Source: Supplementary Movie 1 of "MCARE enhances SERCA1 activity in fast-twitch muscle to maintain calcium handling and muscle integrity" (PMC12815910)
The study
The authors ask what MCARE does in muscle cells, using mouse C2C12 myotubes (muscle fibres differentiated in culture), primary myotubes and knockout mice. They follow calcium and contraction during electrical pulse stimulation (EPS).

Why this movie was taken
It compares calcium signals in control and MCARE-expressing C2C12 myotubes during EPS. Adenovirus was used to express MCARE or, as control, LacZ. Cells were loaded with Fluo-8, a calcium indicator dye (green, brighter when cytosolic calcium rises), and filmed on a widefield-type fluorescence microscope. The pulses are probably the standard 23 V, 2 ms; the movie's own description does not give the setting. The first frame is labelled "Control" and the last "MCARE", so the two conditions appear to be shown one after the other, in different fields. No clock or scale bar is visible in these two frames, and the frame interval and pulse times are not stated.

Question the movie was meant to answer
Does Fluo-8 fluorescence in the myotubes change during electrical stimulation, and how do control and MCARE-expressing cells compare?

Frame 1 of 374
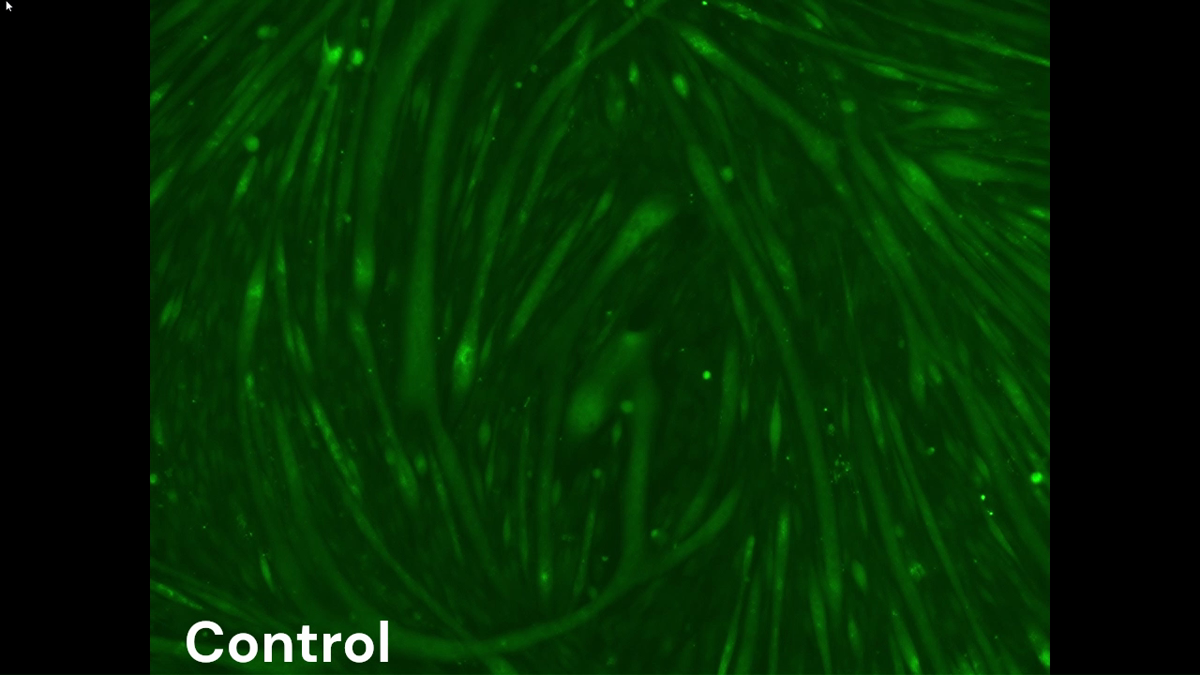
These control C2C12 myotubes, expressing LacZ, appear to be at or near rest, with low Fluo-8 signal along their length and no fibre standing out as strongly activated. Each long, smooth tube is a syncytium made by fusion of many myoblasts, and neighbouring tubes run in aligned, curving bundles. Among them lie short, spindle-shaped cells, probably unfused myoblasts, and a few bright round cells that are probably detached or dying.

In skeletal muscle generally, a pulse depolarises the surface membrane and T-tubules. The voltage sensor Cav1.1 then opens RyR1 in the sarcoplasmic reticulum, and calcium floods the cytosol, where it binds troponin and permits contraction. SERCA pumps it back, so the size and decay of each transient reflect the balance of release, uptake and stored calcium. The experiment asks whether MCARE, a small transmembrane protein, shifts that balance during stimulation.

Several spindle cells and swollen tube ends are brighter than the long shafts, but Fluo-8 is a single-wavelength dye, so thickness and dye loading could explain this as well as higher calcium. One frame cannot prove rest, since the pulse times are unknown. The useful measure will be each myotube's change from its own baseline, along with any shortening.

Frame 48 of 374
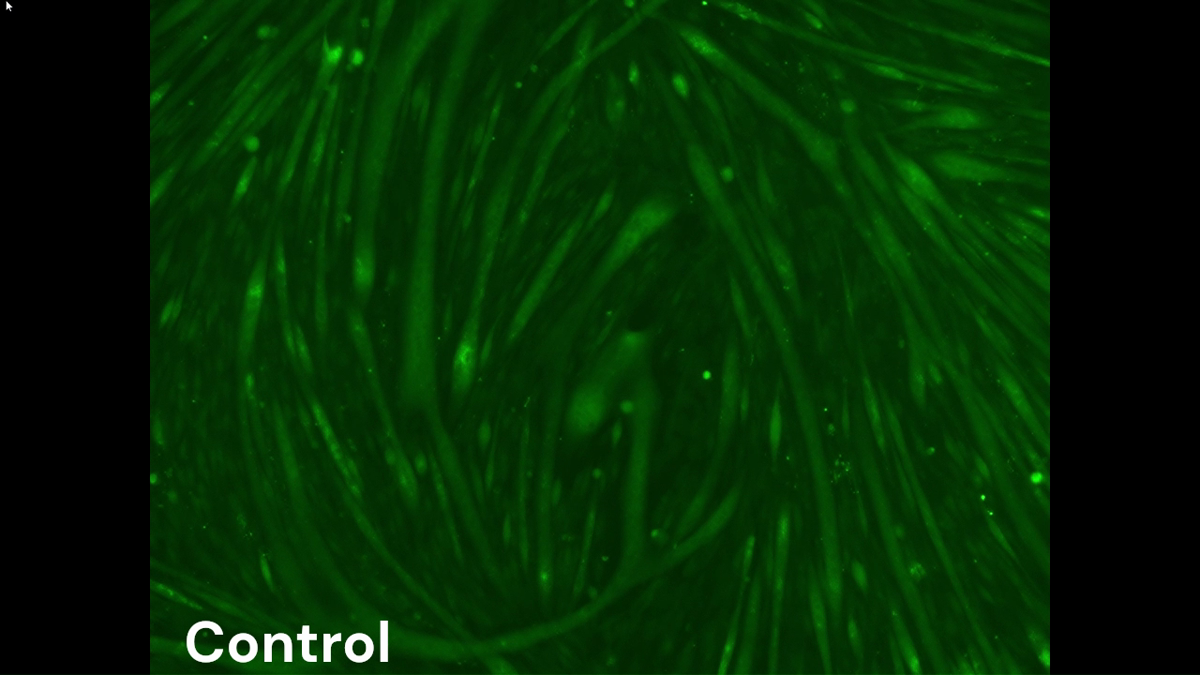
The control myotubes stay at a quiet, steady baseline: no tube shows a clear Fluo-8 rise, and none shortens or tugs on its neighbours. Calcium leaking from the sarcoplasmic reticulum is therefore probably being balanced by SERCA uptake and export across the surface membrane, with too little free calcium to drive visible contraction. Either the pulses have not started or these cells are not responding to them; the movie does not yet separate the two. A brief transient falling between the sampled moments could also be missed.

The swollen tube ends and spindle cells that were bright at the start remain equally bright. That steadiness argues against repeated local calcium release there and fits thicker cytoplasm or heavier dye loading, although sustained high calcium is not excluded. Because the dye signal has not noticeably faded and the tubes have not moved, this stretch gives a stable baseline for judging any later response.

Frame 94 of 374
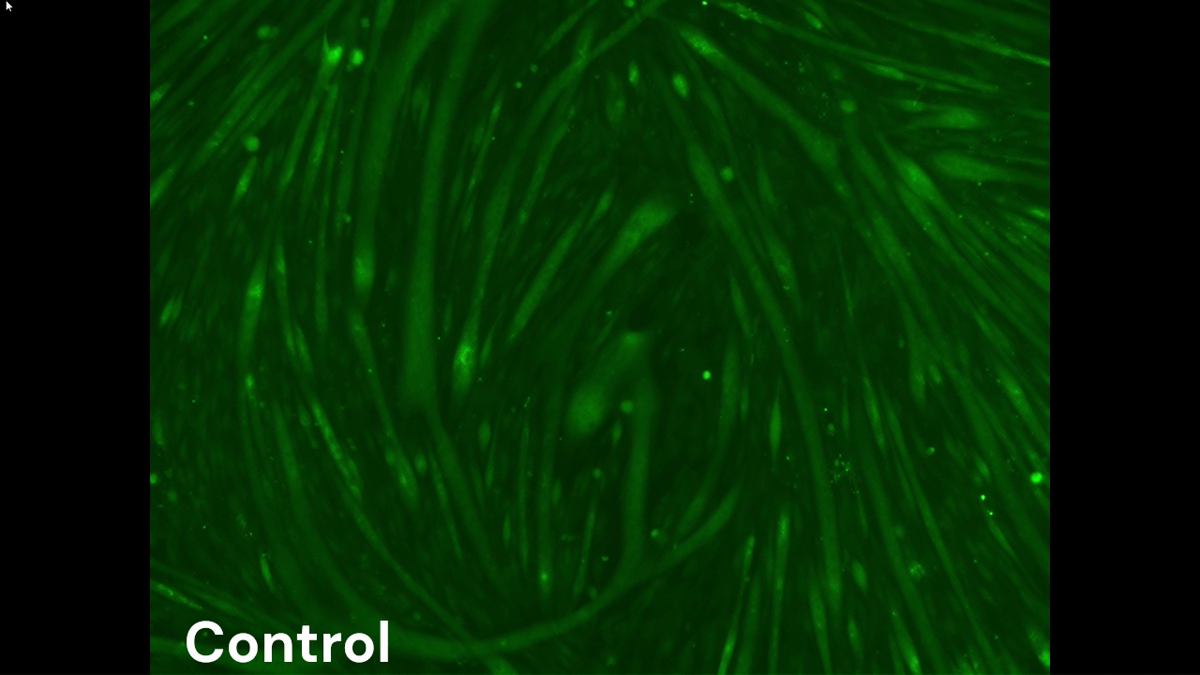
The control myotubes remain at their resting baseline: no tube shows a Fluo-8 rise that stands out from the small flicker between frames, and none shortens, bends or drags a neighbour. The bright swollen tube ends and spindle cells also hold their signal and shape, so there is still no sign of a local calcium release or a wave spreading along a fibre.

The longer quiet stretch also shows no obvious spontaneous calcium oscillation or twitching, so a later synchronous rise would be easier to attribute to the pulses. If pulses are already being delivered, excitation is failing to produce a detectable release. In other work, C2C12 myotubes often respond weakly when their T-tubules, Cav1.1–RyR1 coupling and sarcomeres are immature. Without pulse times, though, this could equally be a pre-stimulation period, so it says nothing yet about MCARE.

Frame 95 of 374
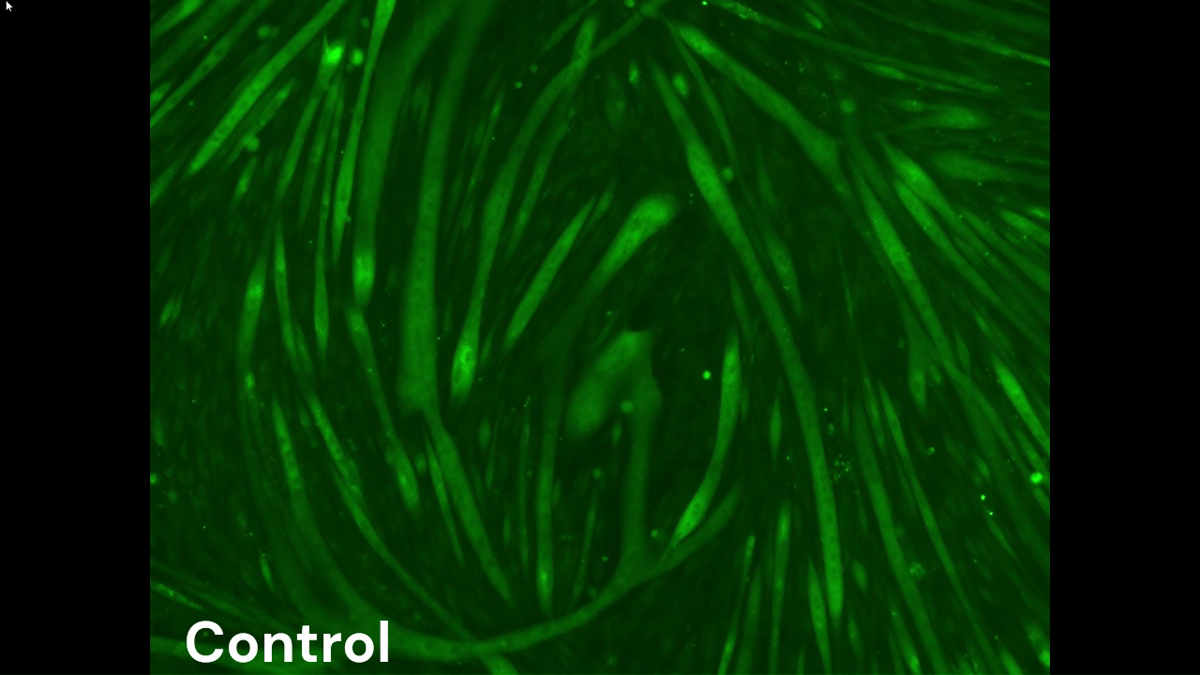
The control myotubes now release calcium together. Within one frame, Fluo-8 rises along many tubes in separate bundles, including some that were barely visible at rest. Many unfused-looking spindle cells, the round cells and the gaps between tubes hardly change, which argues against a brighter lamp and points to a response of differentiated muscle.

Such synchrony, without a wave passing from tube to tube, fits an electrical pulse depolarising all the tubes at once and probably opening RyR1 through Cav1.1. The rise is too fast for this frame rate to show where it began. Tubes brighten unequally, perhaps through differences in maturity, calcium stores or dye loading.

No clear shortening accompanies the rise; contraction may lag, or the sarcomeres may be too immature. The earlier quiet stretch now looks like a pre-stimulus baseline, making the idea of weak or failed coupling less likely for these responding tubes.

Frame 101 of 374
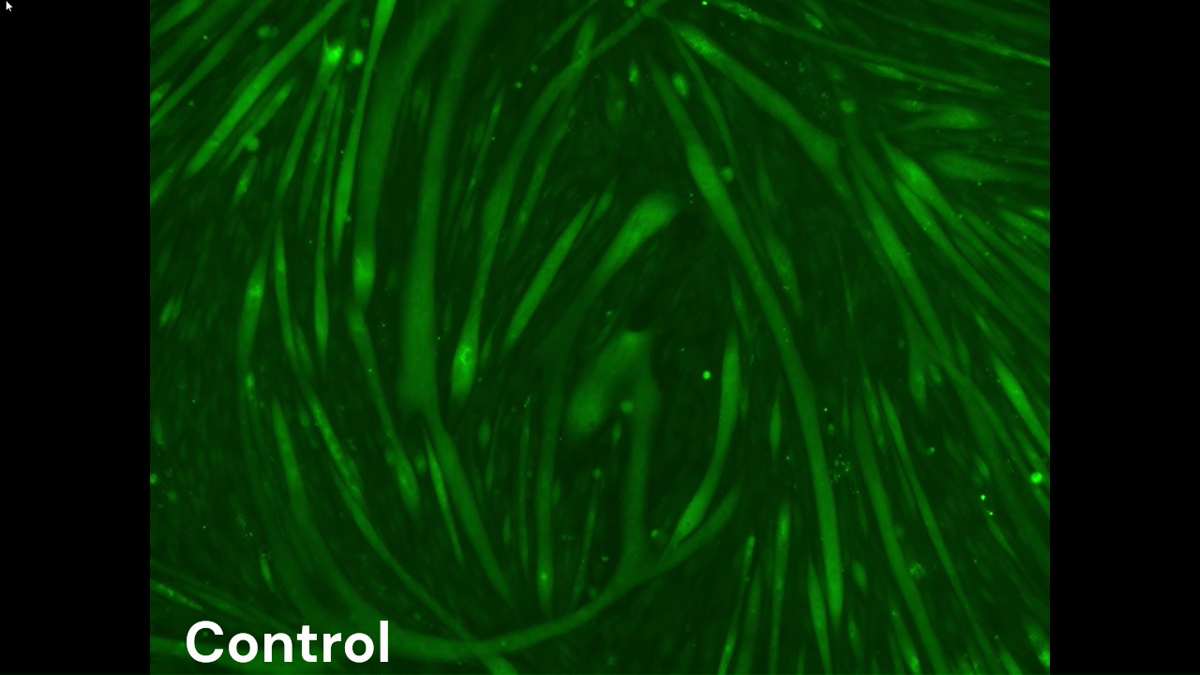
The control myotubes pass their calcium peak and begin to clear it. Fluo-8 edges slightly higher until about frame 98, when the most responsive tubes stand about 50% above rest, then falls along many tubes at once to roughly 70% of that rise by frame 101. Round cells and the spaces between tubes barely change, which argues against bleaching or a dimmer lamp.

A near-immediate rise followed by a slower fall is expected when RyR1 channels open briefly and close, leaving SERCA to pump calcium back into the sarcoplasmic reticulum. Cytosolic buffers, and Fluo-8 itself, probably slow the visible fall. At the peak, small oval patches inside many tubes stay darker than the cytosol around them, then become less distinct as the cytosol falls. They are probably myonuclei, which calcium and dye signal would reach later by crossing the nuclear envelope.

One thin tube beside the base of the widest tube rises later and still holds about 90% of its signal, so its release or uptake probably differs. No second rise appears, and the tubes show no clear shortening, perhaps because force is weak, attachment is firm or contraction is suppressed for imaging.

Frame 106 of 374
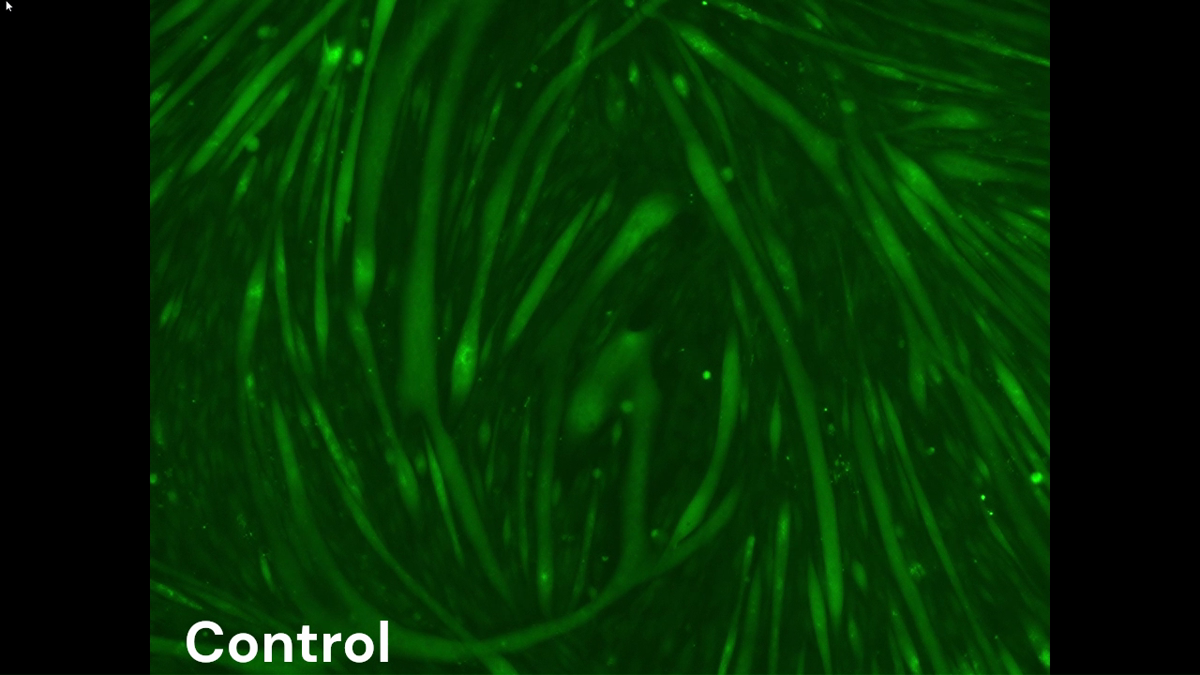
The control myotubes are still in the middle of recovery. Along the responding tubes, more than half of the rise in Fluo-8 remains: it falls from about 70% of the peak rise at frame 101 to about 60% at frame 106, and the club-shaped tube end follows the same course. Calcium is therefore still well above rest, and SERCA probably has most of its work left, drawing on calcium that also comes off buffers and dye. The fall looks uneven because the movie holds the same image for several frames, so the pauses need not be biological.

The thin tube beside the base of the widest one lags further, with about 80% of its rise left while its broad neighbour has a little over half. Since each is compared with its own rest, slower removal or prolonged release there is more likely than heavier dye loading alone.

No new synchronous rise appears, so there is no sign of another effective pulse or of transients summing. The tubes also keep their length and position, giving no evidence of delayed contraction.

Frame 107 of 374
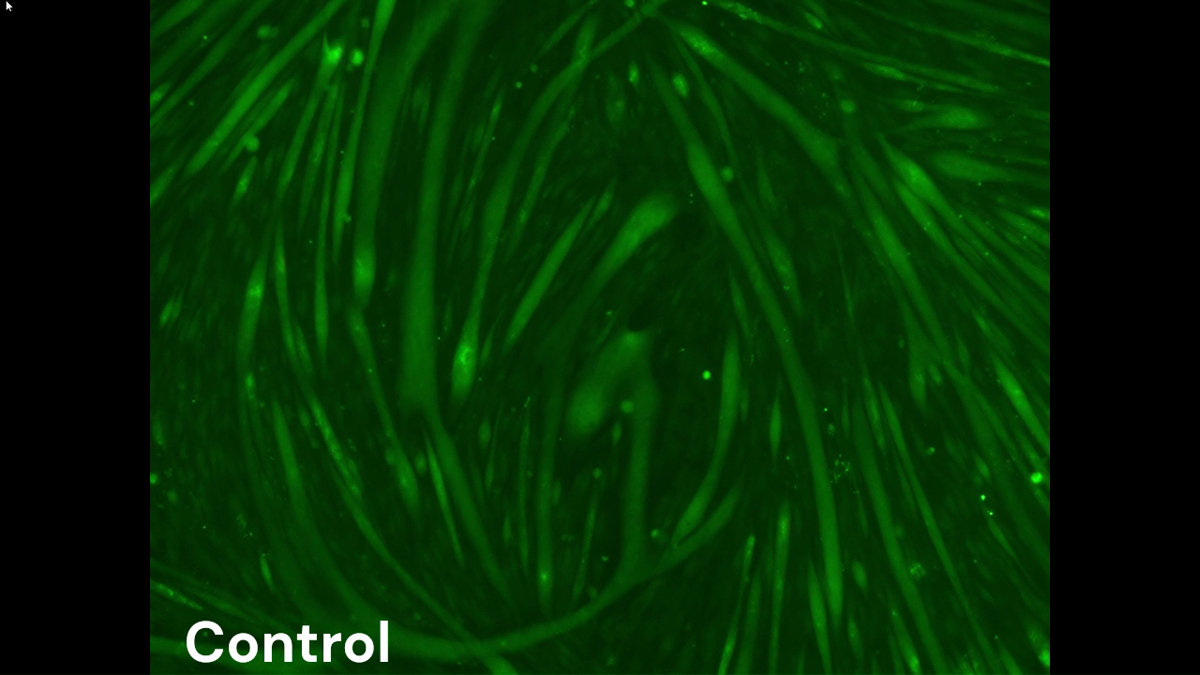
The control myotubes clear more calcium over this single frame. Fluo-8 in the responding tubes drops from about 60% to about 45% of its peak rise, in the club-shaped end, the long tubes and the aligned bundles together, while round cells and the spaces between tubes hold steady. Removal therefore still clearly outpaces release, and these tubes are far from rest.

A shared drop of this size fits SERCA uptake continuing in all the tubes at once after RyR1 has closed. It looks abrupt because the movie refreshes unevenly, so it is better read as one sample on a smooth decline than as a sudden burst of pumping.

The thin tube beside the base of the widest one also falls but still keeps about 70% of its rise, so it remains slower than its neighbours. No tube fires again, and every tube keeps its outline and position, so there is no sign of a new effective pulse or a late contraction.

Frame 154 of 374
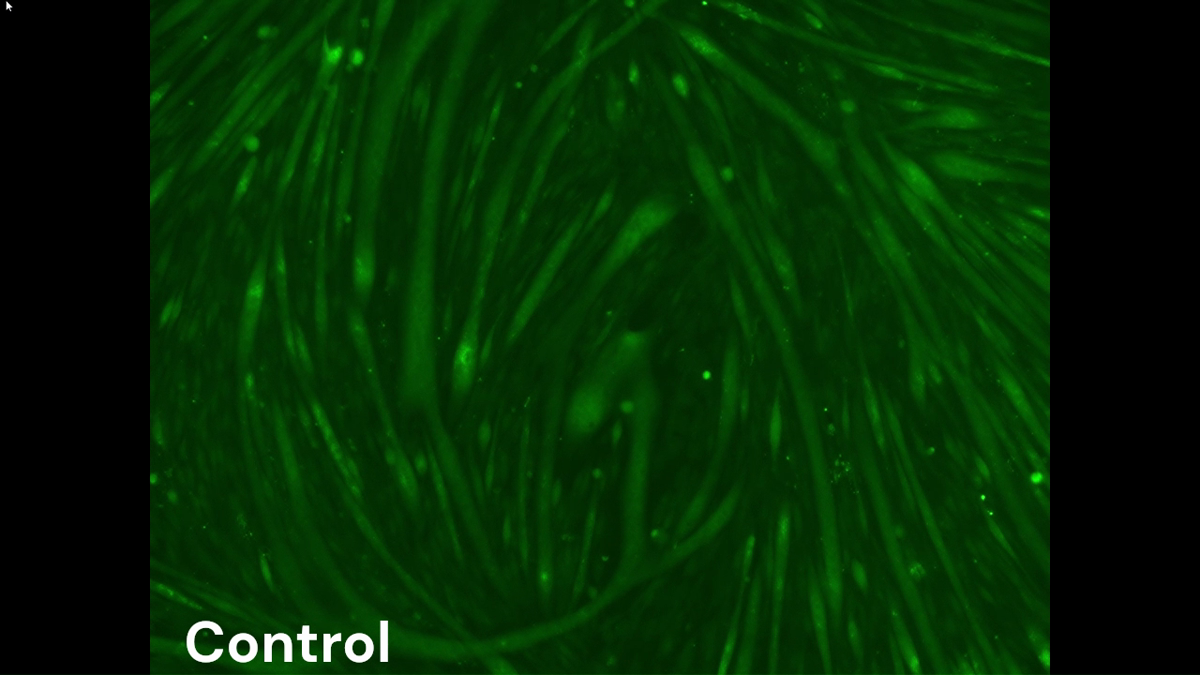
The control myotubes almost finish clearing calcium. Fluo-8 falls along the aligned tubes beside the widest one, the long tubes across the field and the curved tube near the centre, from about 45% of the peak rise at frame 107 to a little over 10% by frame 131 and only a few per cent now. Across the tubes the fall is close to exponential, with a time constant of about 15 frames, so what looks like an early loss followed by levelling off is probably one continuous recovery.

The round cells and several spindle cells barely dim, so bleaching is an unlikely main cause. SERCA is probably refilling the sarcoplasmic reticulum, with buffers and dye giving up bound calcium slowly. The thin tube beside the base of the widest one clears about half as fast as its broad neighbour and still holds roughly a tenth of its rise, which points to slower uptake or longer release there.

No second synchronous rise appears, and the tubes keep their length and position, so no further effective pulse or lasting contraction is evident.

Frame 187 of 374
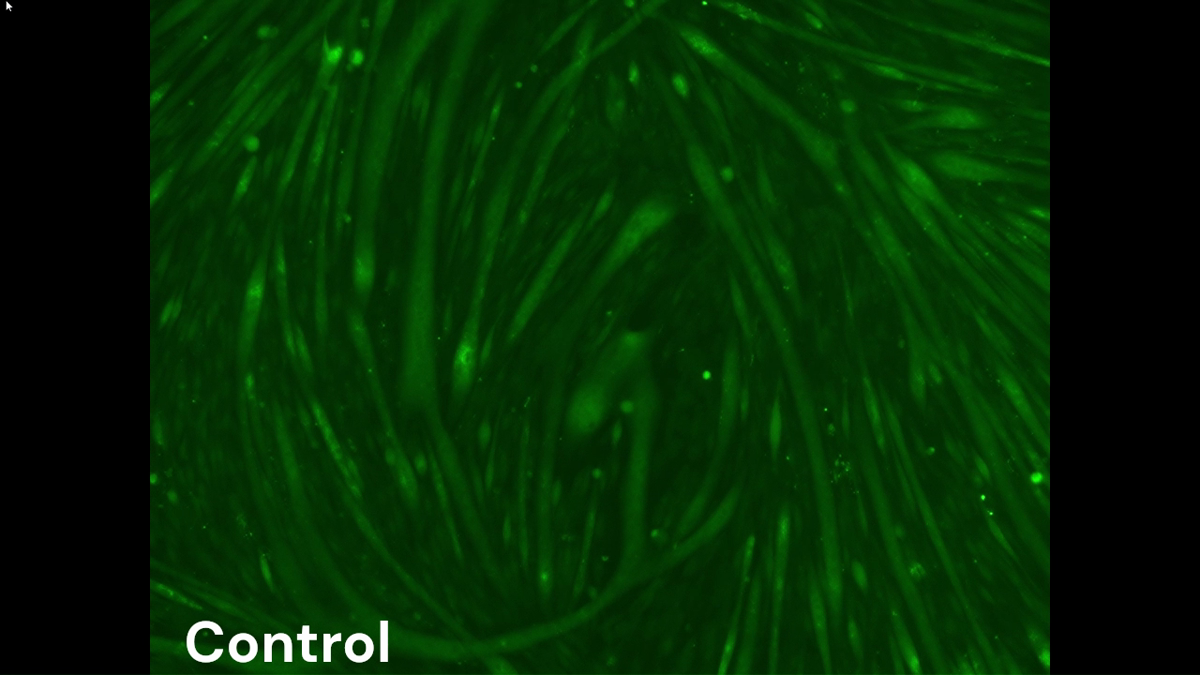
The control myotubes settle at rest, with only the last few per cent of the calcium rise fading over this stretch. The widest tube, the club-shaped end and the long aligned tubes change too little to see by eye and reach their own starting Fluo-8 level by the end; the slow thin tube keeps a trace of its rise. SERCA uptake and export across the surface membrane therefore probably match the leak into the cytosol again. Cells that did not respond lose less than about 1% over the same recording, so bleaching contributes little to the return. A steady Fluo-8 level cannot show whether the sarcoplasmic reticulum has fully refilled.

No tube fires on its own after the transient, and no second synchronous rise appears, so the single release still fits an external trigger better than spontaneous activity. Its abrupt rise, long decay and lack of visible contraction give the control pattern against which MCARE-expressing myotubes can be judged. Since those cells are in a different field, the fair comparison is each tube's change from its own baseline, not raw brightness.

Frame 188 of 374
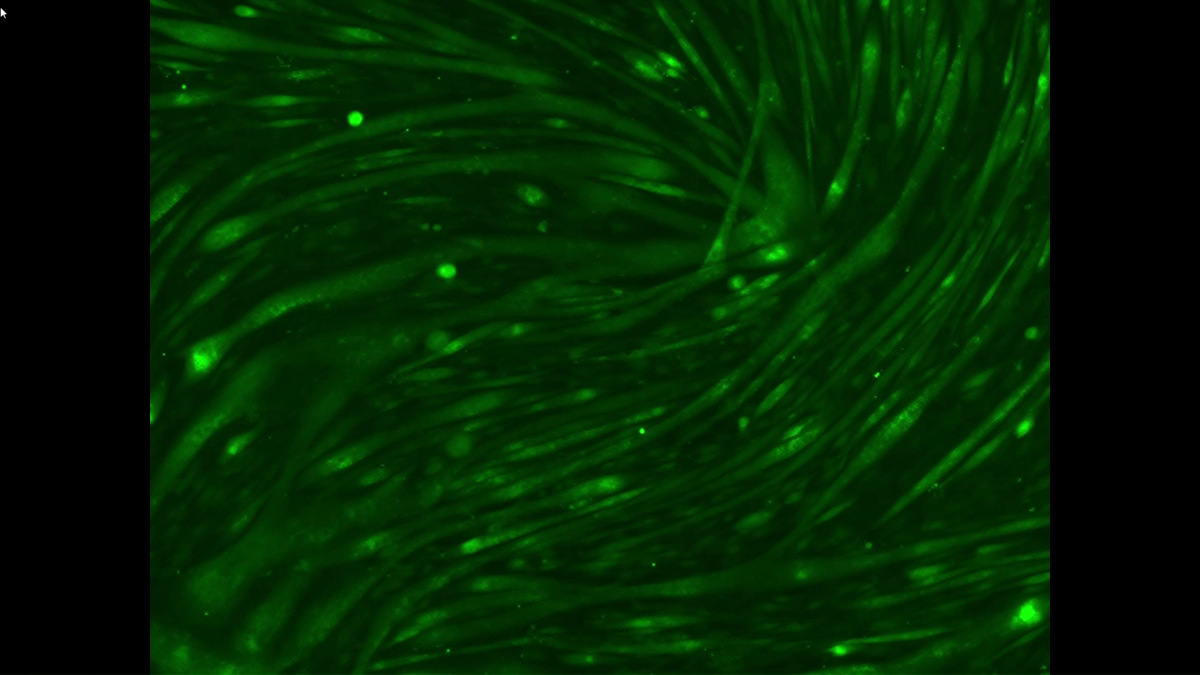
The movie now cuts to a different culture, so the change is not a cellular response. Because the closing frame is labelled MCARE, these are probably the MCARE-expressing myotubes. They too have fused into long, aligned tubes that sweep in curved bundles, with short spindle cells and a few round cells among them, so MCARE expression has not prevented fusion. A single field cannot show whether it alters how well the cells differentiate.

Most shafts carry modest Fluo-8 signal, while some swollen ends and short cells are brighter. This looks like rest, but one frame cannot prove it, and differences in brightness from the control field could reflect dye loading, thickness or tube density.

If MCARE affects excitation or RyR1 release, the size of the transient or the share of tubes responding should differ from control. Altered SERCA uptake should mainly change the decay, and perhaps the store available for release.

